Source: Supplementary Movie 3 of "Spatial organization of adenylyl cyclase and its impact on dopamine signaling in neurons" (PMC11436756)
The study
The authors express tagged adenylyl cyclases (AC, the enzymes that make cAMP) in cultured striatal medium spiny neurons from embryonic day 18 rats. They ask where each AC isoform sits in the cell and how its location affects signalling through PKA, the cAMP-dependent kinase.

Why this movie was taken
It is the live-cell part of a comparison of where AC9 and PKA lie in the neuron. The neuron expresses the PKA catalytic subunit fused to GFP (PKAcat-GFP, green) and AC9-HaloTag labelled with the JF549 dye (magenta). The paper calls the green spots PKA cat puncta and the magenta structures AC9-containing endosomes. Cells were kept at 37 °C on a spinning-disk confocal and treated with 10 µM dopamine. The methods give one image every 20 s for 30 min, with dopamine added after a 1 min baseline; no clock is printed, so the exact timing of these 79 frames is not certain. Single merged panel, a small, highly magnified region. Scale bar 1 µm.

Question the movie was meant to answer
How are the PKA cat and AC9 signals positioned relative to each other over time in a dopamine-treated neuron?

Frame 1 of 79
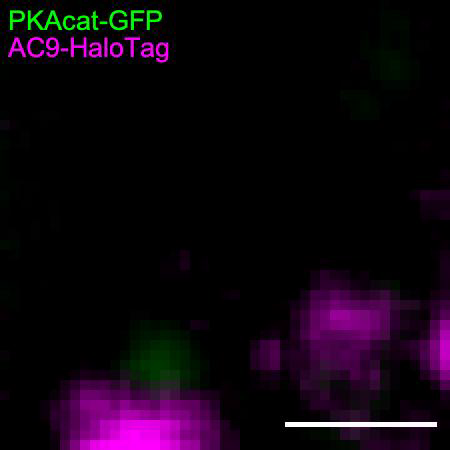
This patch of a striatal medium spiny neuron brings together the two ends of the cAMP pathway: AC9, a membrane-spanning enzyme that makes cAMP, and the PKA catalytic subunit, which cAMP unleashes. In D1-type neurons, dopamine receptors act through Gs/Golf to stimulate cyclase; cAMP then binds PKA's regulatory subunits and the catalytic subunits let go. AC9 is a special case: full-length AC9 is largely insensitive to Gs in one set of studies (PMC9873982), yet in HEK293 cells Gs activation drives it into endosomes, where it supplies the endosomal part of the cAMP response (PMC7332294). The movie asks whether PKA clusters stay near such endosomes under dopamine.

AC9 is already concentrated in several compartments about half a micron to a micron across, so this neuron has an endosomal AC9 pool at the start, probably before dopamine, though the timing is uncertain. One PKAcat punctum, about half a micron wide, abuts the brightest endosome, which is only partly in view, with signals mixing only at the border: adjacent rather than coincident, although blur at this scale cannot prove contact. Probably it is inactive holoenzyme held by regulatory subunits; in fixed neurons of this study AC9 endosomes lie against Golgi-associated PKAcat stores, so it may be a Golgi element, but no Golgi marker is present here. A second AC9 compartment has a dim interior and only traces of PKAcat, while other faint PKAcat patches lie away from AC9, so pairing is not universal.

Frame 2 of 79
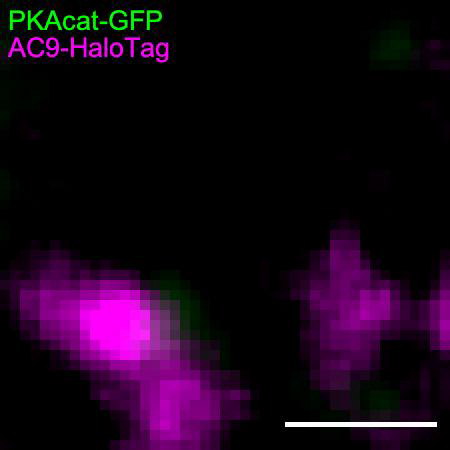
The brightest AC9 endosome is mobile, and the PKAcat punctum stays at its flank. The endosome shifts about 0.8 µm, assuming it is the same one, and a second AC9-rich lobe now trails behind it, either a tubular extension, a neighbouring endosome, or membrane that lay out of view before. The other AC9 compartment and the distant PKAcat patch shift much less, roughly 0.15 µm the same way, so drift could explain those small shifts but not the whole move. Motors on microtubules probably carry the endosome; if frames are 20 s apart, this is a slow net displacement, perhaps short runs with pauses.

PKAcat moves less, about 0.3 µm, and its signal is as strong and compact as before. It looks like a crescent only because part of it now overlaps the endosome's border, with centres just over 0.3 µm apart. That fits a loose tether, but also an endosome sliding past a nearly stationary cluster. There is no sign that catalytic subunits leave, and dopamine may not yet be present.

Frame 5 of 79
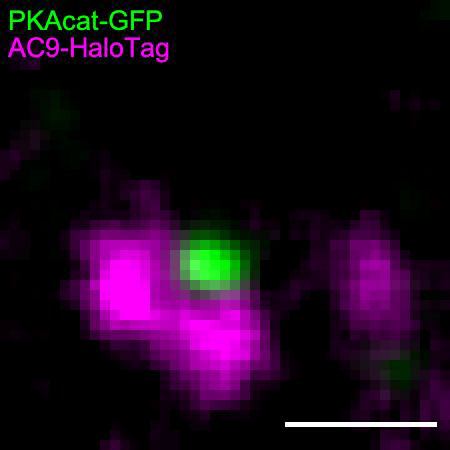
The PKAcat cluster persists and stays beside AC9 while the endosomes around it remodel. The punctum stays compact, roughly half a micron wide, and brightens at least fourfold in three steps. Movement into focus is the simplest cause. New PKAcat recruitment could also contribute, but distant patches stay faint, and brightness in one optical plane does not report kinase activity.

The AC9 membranes pass through an arched shape, then resolve into two bodies with only faint signal between them, and finally appear bridged again. This could be tubulation and transient contact between endosomes, or one folded compartment rotating; fission and fusion are not established. PKAcat now sits in the notch between them, about 0.5–0.6 µm from each centre, with mixing only at its edges. Other structures shift about 0.2 µm the same way, so drift explains part of the movement. The kept adjacency supports a tether, though local crowding could also hold them together.

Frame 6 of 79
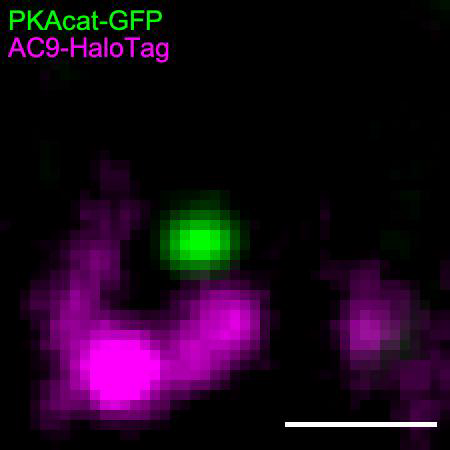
The AC9 compartment opens out around the PKAcat punctum, and their signals separate almost completely. If the bright body is the same one, it has moved about 0.55 µm away, leaving its centre roughly 1 µm from PKAcat. A continuous AC9-positive arm links it to a dimmer lobe still 0.55 µm from PKAcat, and a fainter extension rises on the far side. This cup-like outline could come from motors drawing membrane into tubules, or from a folded endosome turning through the focal plane.

PKAcat stays compact and bright, shifting only about 0.15 µm, so losing the border overlap does not disperse it. Any attachment is therefore loose or limited to the nearby lobe; chance proximity remains possible. The separate AC9 compartment moves about 0.3 µm, while a faint PKAcat patch now touches its edge. Stage drift alone cannot explain these opposing shifts, though a delay between capturing the two labels could alter apparent overlap.

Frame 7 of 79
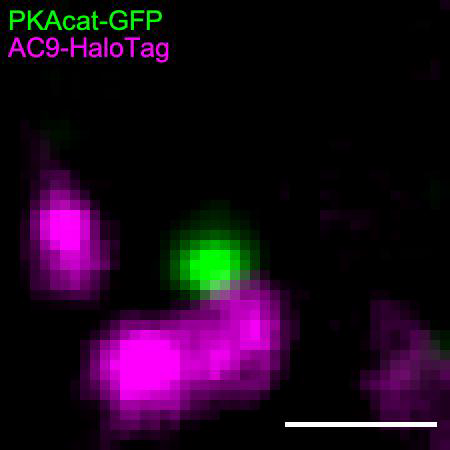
The AC9 compartment appears to divide: the faint extension on its far side is replaced by a compact, much brighter body, separated from the main endosome by a signal-free gap. Motor pulling followed by scission of a tubule could do this, with the stretched membrane rounding up. However, the gain in brightness also fits a separate endosome entering focus, so last frame's extension may never have been continuous with the main body. The new body has no PKAcat partner and lies about 1 µm from the punctum.

PKAcat stays with the other arm, which still bridges the brightest endosome and the nearby lobe. Punctum and lobe each shift about 0.15 µm, remain about half a micron apart between centres, and regain a narrow border overlap. That weakly favours association with this lobe, but the separate AC9 compartment also shifts in broadly the same direction while dimming, so drift may contribute. The punctum remains bright, showing no sign of dispersal.

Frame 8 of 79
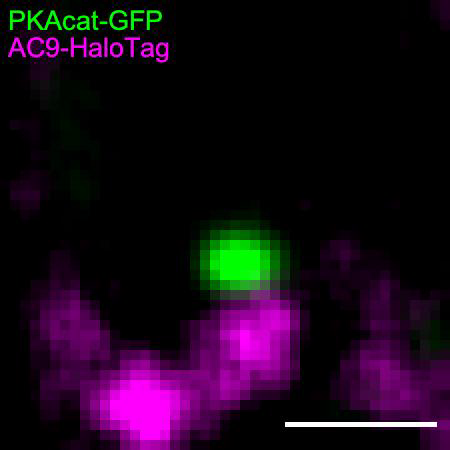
The PKAcat punctum keeps its place beside one AC9 lobe while the brightest endosome moves away. The punctum shifts about 0.2 µm and the lobe about 0.1 µm, yet their centres stay roughly half a micron apart with a thin shared border. Meanwhile the distance from PKAcat to the brightest endosome grows from about 0.8 to 1.1 µm. This strengthens the case for association with the lobe rather than the brightest membrane, though slow movement in a shared, crowded cytoplasm could look the same. A dimmer AC9 bridge still joins lobe and endosome, as if the membrane between them were stretching.

The compact AC9 body that seemed to split off last frame is gone from its position; a much dimmer, diffuse patch lies about 0.6 µm away, touching the main endosome. It may have moved back while leaving focus, or this may be different membrane, so last note's apparent division is not supported as a lasting separation. PKAcat remains bright and compact, with no sign of dispersal.

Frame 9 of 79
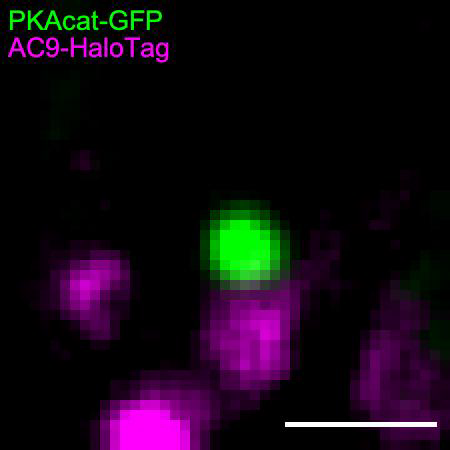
The AC9 endosomes separate further, and the PKAcat punctum stays with the nearby lobe. The bridge between this lobe and the brightest endosome fades to a faint haze as the endosome moves at least 0.15 µm farther away, partly out of view. Stretched membrane may be thinning, or two touching endosomes may be parting; scission is not shown. PKAcat is now about 1.4 µm from the brightest endosome but only 0.6 µm from the lobe's centre, with their narrow border overlap kept. The lobe barely moves while PKAcat shifts about 0.1 µm away, so any attachment has some slack, and neighbouring immobility remains possible.

The diffuse patch beside the main endosome becomes a brighter, compact AC9 body about 0.25 µm away, again across a signal-free gap. Its return favours a separate endosome moving in and out of focus over fresh budding. It has no PKAcat partner, so carrying AC9 alone does not predict a punctum.

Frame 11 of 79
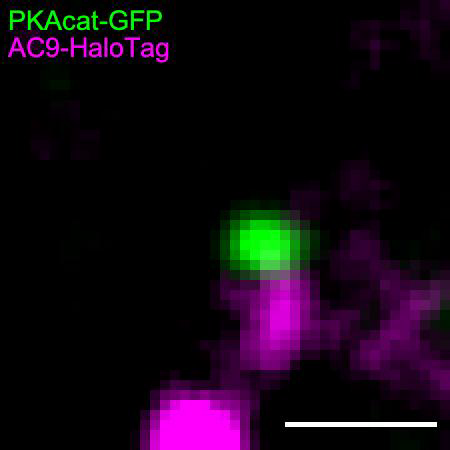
The PKAcat punctum stays with the lobe as both move, while the AC9 membranes keep rearranging. Both barely move at frame 10, then step together by 0.15–0.2 µm at frame 11 as the lobe narrows, ending about 0.5 µm apart between centres with a narrow mixed border. A joint step without a measurable lag fits a link between them, though the main endosome also moves about 0.3 µm the same way over the two frames, so shared cytoplasmic flow or drift could contribute.

The bridge between lobe and main endosome strengthens, then fades again without disappearing. Last note's progressive separation therefore looks more like fluctuating contact or a tubule passing through focus than scission. The unpaired compact AC9 body vanishes within one frame and does not return, most simply by leaving the focal plane. The separate AC9 compartment becomes branched, and a faint arm reaches toward the lobe; this may be tubulation, but fusion is not established. PKAcat remains compact, with no clear dispersal.

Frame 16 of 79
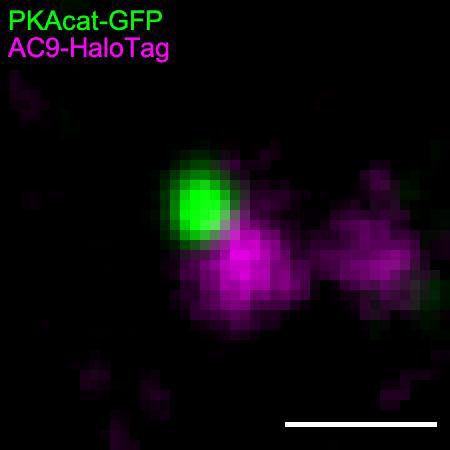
The PKAcat punctum remains paired with the lobe after the brightest AC9 endosome has left. The endosome recedes, leaves the field by frame 15 and does not return, while the lobe persists as a separate body after their bridge fades. Whether a tubule broke or two touching endosomes parted is unresolved, but the pairing does not require the AC9-richest membrane nearby.

PKAcat shifts about 0.5 µm overall and the lobe about 0.4 µm, yet their centres stay about half a micron apart with a thin mixed border. PKAcat also swings partway around the lobe, as a flexible tether might allow. However, the largest step comes last and is shared by the other AC9 compartment, so flow or drift probably explains much of that joint movement.

In that step the lobe dims and broadens, and a faint AC9 haze lies between it and the other compartment; contact or fusion is not established. PKAcat stays compact and bright. If frames are 20 s apart, dopamine has probably been present for minutes without visibly dispersing this cluster.

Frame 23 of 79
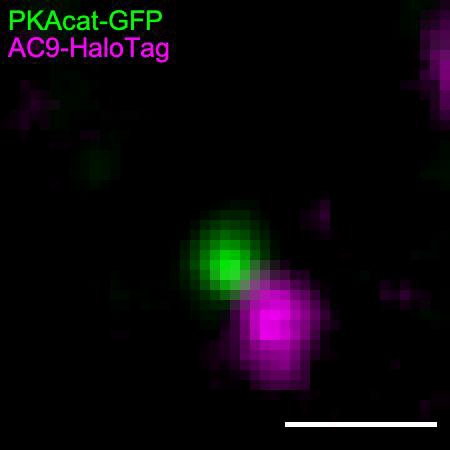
The PKAcat punctum and its AC9 lobe travel together while the neighbouring AC9 compartment goes its own way. PKAcat and lobe each move about 0.4 µm, keeping their centres half a micron apart and the same narrow border overlap. The other compartment, if it is the same one, moves more than a micron in a diverging direction. Uniform drift cannot explain that, so a physical link or shared carrier becomes more likely, although local flow remains possible. The haze joining lobe and neighbour proves transient, with no lasting fusion.

Another AC9 body appears about 1 µm from PKAcat in one frame and is gone soon after, probably an endosome crossing the focal plane without pairing.

PKAcat stays bright until the last frame, then dims abruptly with a softer outline while the lobe stays bright. Catalytic subunits could be leaving under dopamine, but the pair tilting through focus fits equally well, and an earlier dimming recovered.

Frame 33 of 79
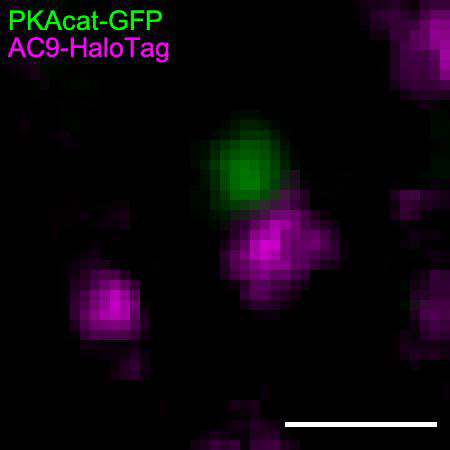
The PKAcat punctum goes through a dim, loose phase and re-forms beside the same AC9 lobe. It rebounds at frame 24 and stays compact through frame 28, so the previous dimming was not an abrupt dispersal, although it loses about a third of its signal along the way. At frame 30 the signal roughly halves and blurs, and in frame 31 a shoulder spreads sideways, before it partly brightens and rounds up again. The AC9 lobe also dims by about a third at frame 30, so both probably tilted out of focus; but the lobe is nearly back by frame 32 while PKAcat is still dim, so shared focus explains only part. A reversible release of catalytic subunits is possible, but no biosensor here tests it.

The centres drift apart from 0.5 to about 0.7 µm and border mixing nearly vanishes, then the gap closes again to about 0.5 µm as a thin AC9 extension lies along the punctum's flank. This recovery fits a link with slack.

An unpaired AC9 endosome enters at frame 25 and ends about 1.25 µm away, sharing the final shift, so flow or drift explains part of that movement. A haze from the lobe to another AC9 compartment again proves transient.

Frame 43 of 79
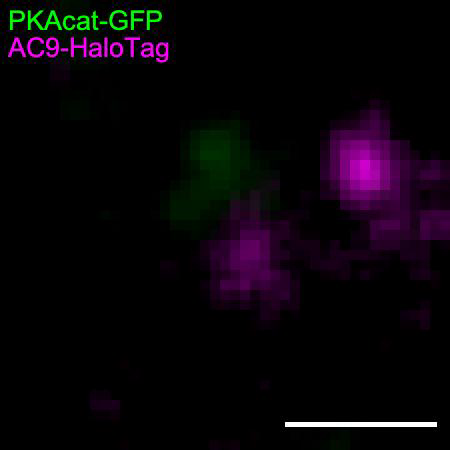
The PKAcat cluster now loosens beside its AC9 lobe for longer than in earlier dim phases, with partial returns. It first presses against the lobe at frame 34, where border mixing is broadest, and holds its brightness through frame 35. It then fades sharply by frame 38, partly rounds up at frames 40 and 42, dims in between, and ends as two faint connected patches. The lobe is still fairly bright at frames 38–41, when PKAcat is weak, and dims at frame 42 just as PKAcat recovers, so a shared loss of focus explains little of this before the joint dimming at frame 43. Catalytic subunits may be leaving and returning under dopamine, or the cluster may be deforming, but PKAcat tilting through the plane on its own is enough; steady GFP bleaching would not give the partial returns.

The pairing still holds: the larger patch lies about 0.7 µm from the lobe's centre and the smaller about 0.5 µm, with little border mixing. Meanwhile another AC9 endosome moves in and brightens about 0.8–1 µm from PKAcat without gaining a punctum, and the unpaired one on the other side leaves view. A patchy AC9 haze appears between lobe and newcomer, but fusion is not established.

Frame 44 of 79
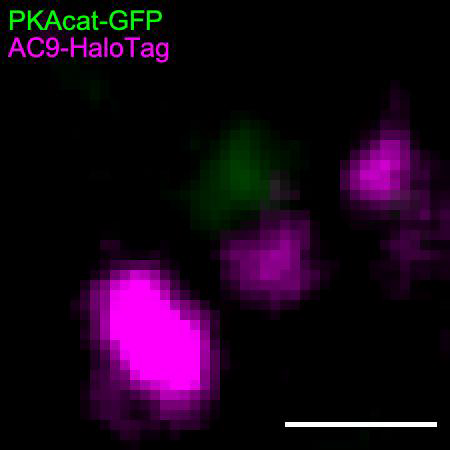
A large AC9 endosome, about 1 µm long, enters this patch within a single frame, where there was almost no AC9 signal before. Motor transport or movement up into the focal plane probably brought it here, since dopamine-driven AC9 internalisation would be unlikely to build so large a compartment in one step. Its centre lies about 0.9 µm from the paired lobe and 1.2 µm from PKAcat, with a signal-free gap to the lobe and no punctum of its own. Even the AC9-richest membrane in view therefore need not carry a PKAcat cluster.

The two PKAcat patches merge into one diffuse, slightly brighter body as the lobe also brightens. That joint recovery supports focus as part of the previous dimming and argues against lasting fragmentation, although some subunit loss remains possible. PKAcat and lobe shift about 0.2 µm the same way, with centres roughly 0.65 µm apart and a small mixed spot at their border. The neighbouring endosome shifts similarly but less, so drift may contribute.

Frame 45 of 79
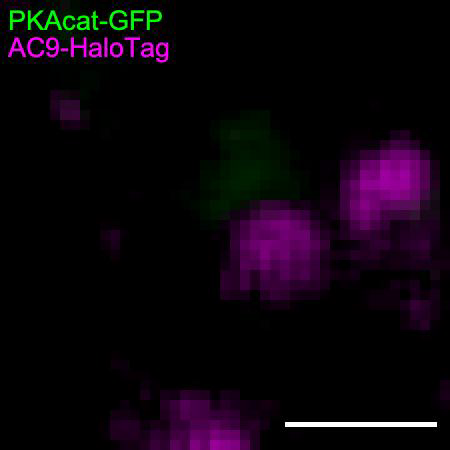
The large AC9 endosome leaves its place within one frame of arriving, and a dimmer AC9 body lies cut off by the field edge, about 0.7 µm or more away. If this is the same endosome, microtubule motors could easily cover that distance in 20 s. Leaving the focal plane while another endosome appears is equally possible. Its visit leaves no AC9 bridge to the paired lobe and no new PKAcat punctum.

The PKAcat cluster fades again, losing nearly half its signal, so last frame's recovery was brief. The lobe becomes rounder and dims much less, and the neighbouring endosome also dims a little, so shared defocus explains only part of this fading. Loss of catalytic subunits could contribute, but PKAcat may simply have tilted out of plane by itself. What remains of it still abuts the lobe, about 0.55–0.6 µm between centres, although the small mixed spot has gone. The association therefore outlasts both the endosome's departure and the cluster's compact form.

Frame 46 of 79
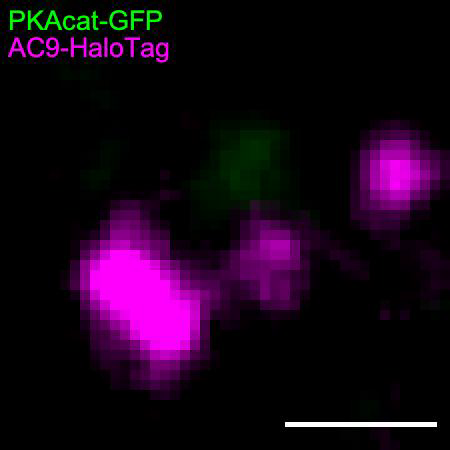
A large AC9 endosome again dominates the patch, elongated and about 1.1 µm long, roughly 0.9 µm from the paired lobe and 1.1 µm from PKAcat, close to where one lay two frames ago. The body cut off by the field edge is gone, which fits one endosome reversing by about a micron, as opposing microtubule motors could make it do. Separate endosomes crossing the focal plane remain possible.

This time a faint AC9 haze spans the gap to the lobe, which narrows. A membrane tubule could join them, but blur from so bright a neighbour may fill the gap, and earlier hazes proved transient; AC9 transfer is not shown.

PKAcat barely moves and stays diffuse, slightly brighter than before, so its fading has not continued. It remains beside the lobe, about 0.6–0.7 µm between centres with almost no mixing, and is not drawn to the AC9-richest membrane.

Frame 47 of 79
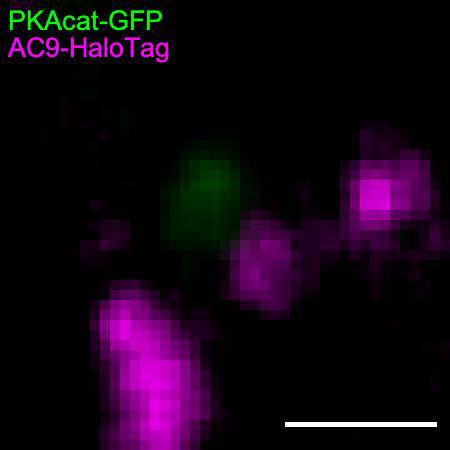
The PKAcat cluster swings partway around its AC9 lobe and keeps its pairing. It shifts about 0.35 µm while the lobe moves less than 0.1 µm, so drift of the whole patch cannot explain the move. The centres go from about 0.7 to 0.6 µm apart, and a trace of mixing returns at the border. Pivoting at nearly constant distance fits a flexible tether, though local cytoplasmic flow could also push PKAcat along: the unpaired endosome on the lobe's other side shifts about 0.2 µm the same way. PKAcat also rounds up without fading further, which weakens the case for continuing subunit loss.

The large AC9 endosome retreats by about half a micron, partly out of view, probably pulled by motors, and dims as if leaving focus. The haze joining it to the lobe disappears, so no lasting fusion formed. A fainter haze now lies between the lobe and the unpaired endosome, where a tubule or blur could produce it.

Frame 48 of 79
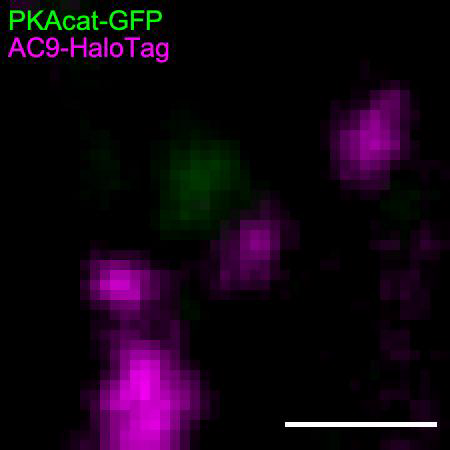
The large AC9 endosome narrows at a waist and now looks like two bodies, a small one about 0.4 µm wide and a larger, brighter one, with centres about 0.7 µm apart and only faint AC9 signal between them. Motor pulling on one end could thin the membrane before scission, but two touching endosomes could equally be parting. An earlier apparent division in this patch did not last, so fission is not shown.

The PKAcat cluster stays beside its lobe, about 0.55 µm between centres, as both shift roughly 0.1 µm the same way. The unpaired endosome beyond the lobe moves about 0.4 µm and dims, and the large endosome's near end moves about 0.25 µm, also broadly the same way. Drift may thus explain the pair's small step but not all the movement. The haze from lobe to unpaired endosome is gone, again without lasting fusion. PKAcat remains diffuse but no dimmer, giving no sign of further subunit loss.

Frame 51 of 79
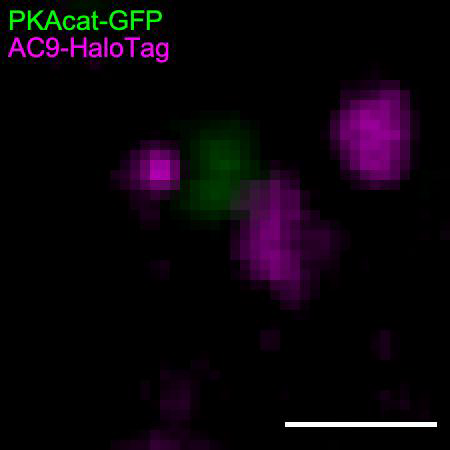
The AC9-rich endosome that seemed to be dividing rejoins and then leaves. Its two ends stay separated by a dim waist in frame 49, form one continuous elongated body in frame 50, and by frame 51 only a faint trace remains. The waist in the last note was therefore not lasting fission; motor transport or defocus could explain the disappearance.

At that moment a compact AC9 body appears against the PKAcat cluster's free side, their centres about 0.4 µm apart. It could be a vesicle split from the departing endosome, whose near end lay about 0.8 µm away, or a different endosome; no intermediate shows which. PKAcat now sits between two AC9 compartments, though contact may be brief.

PKAcat and its original lobe shift together by about 0.15 µm and stay 0.55–0.6 µm apart as the lobe elongates and border mixing returns. PKAcat brightens and rounds up at frame 50 before dimming again. This argues against bleaching or steady subunit loss alone and favours focus changes or reversible reorganisation.

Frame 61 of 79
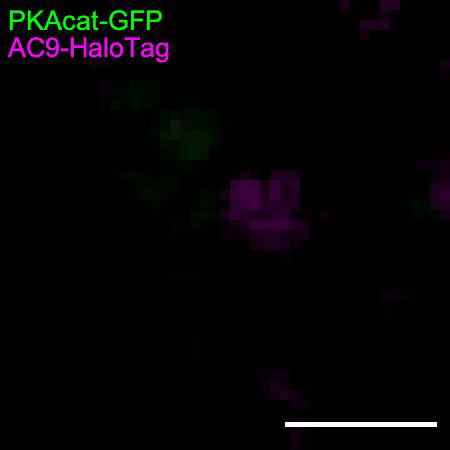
The PKAcat cluster becomes diffuse and ends as its faintest remnant yet, still close to its AC9 lobe. It fades by frame 53 while the lobe stays fairly bright, spreads into a broader haze by frame 59 with border mixing returning, and breaks into faint patches by frame 61. The lobe also dims and turns ragged, so shared defocus or bleaching explains part of this. The early PKAcat loss could reflect catalytic subunits leaving under dopamine, but no activity readout tests that.

The compact AC9 body on the cluster's free side is a brief neighbour that skirts the cluster. It draws away to about 0.7 µm by frame 52, brightens, then moves about 0.75 µm past the cluster between frames 54 and 56, while the lobe shifts only about 0.15 µm. At frame 57 it lies within about 0.5 µm of PKAcat again, with a trace of mixed signal at its edge, and by frame 58 it is gone. Motors probably carry it past without taking PKAcat along. Two other AC9 endosomes also leave: the one beyond the lobe is gone at frame 52, and a larger one appears well away from the pair at frames 55–56 only.

PKAcat and lobe shift broadly together, staying about 0.6–0.7 µm apart between centres. This again favours selective pairing, although the remnant is now too faint to measure reliably, and local confinement could also keep them close.

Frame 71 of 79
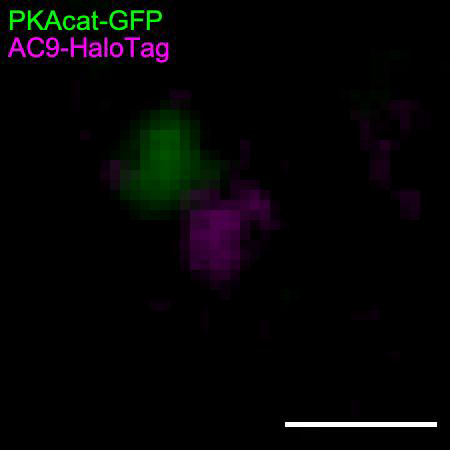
The PKAcat cluster re-forms beside the same AC9 lobe while dopamine is presumably still present, but it flickers rather than settling. From a faint remnant it regains about four times the signal within two frames, fades with the lobe at frame 64, returns at frame 65, sinks nearly to the remnant level at frame 67 as a ragged pair of patches, returns at frames 68–69, turns loose and dim again at frame 70, and is compact at frame 71. It is still well below its brightness in the first third of the movie. The fading by frame 61 was therefore not lasting subunit loss, and bleaching cannot explain it. Swings this fast, within one frame, are most simply movement through the focal plane; reversible release and recapture by regulatory subunits, as cAMP rises and falls, remains a guess.

The lobe briefly narrows to a sliver at frame 68 while PKAcat brightens, so the partners can tilt or leave the plane independently, which may explain earlier unmatched fading.

Their centres range from about 0.45 to 0.7 µm apart and end near 0.6 µm. Border mixing comes and goes, clearest around frames 65–66 and 69 and nearly absent at 67 and 70, as expected of close neighbours with slack rather than one shared compartment. Other AC9 bodies appear more than a micron away but stay without a bright punctum.

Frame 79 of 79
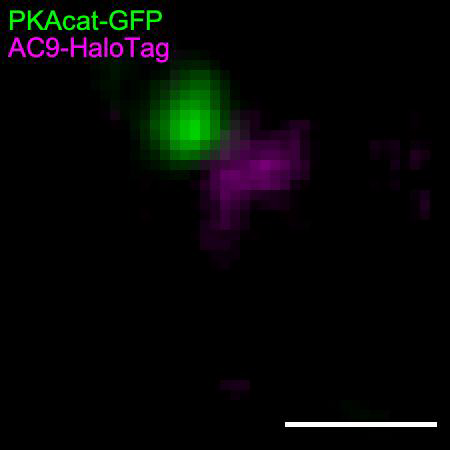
The PKAcat cluster ends the movie compact, bright and still beside its AC9 lobe. Both signals brighten strongly by frame 75, dim at frame 76, and PKAcat then recovers more fully than AC9. The joint rise and fall fits shared focus; some PKAcat re-clustering is possible, but lasting dispersal under dopamine is not seen here, and without an activity readout its kinase state stays unknown.

PKAcat moves about 0.3 µm and the lobe about 0.45 µm the same way, while their centres stay 0.5–0.6 µm apart. The other AC9 traces are too faint to rule out drift in this step. The lobe rounds up, then stretches into a branched form, probably by tubulation or turning. A small AC9 patch overlies the punctum itself at frames 76 and 78, perhaps a vesicle above or below, before mixing returns to the border.

Overall, PKAcat and AC9 remain persistent neighbours, largely without merging. That would suit local cAMP sensing, but neither a tether nor local signalling is shown directly.

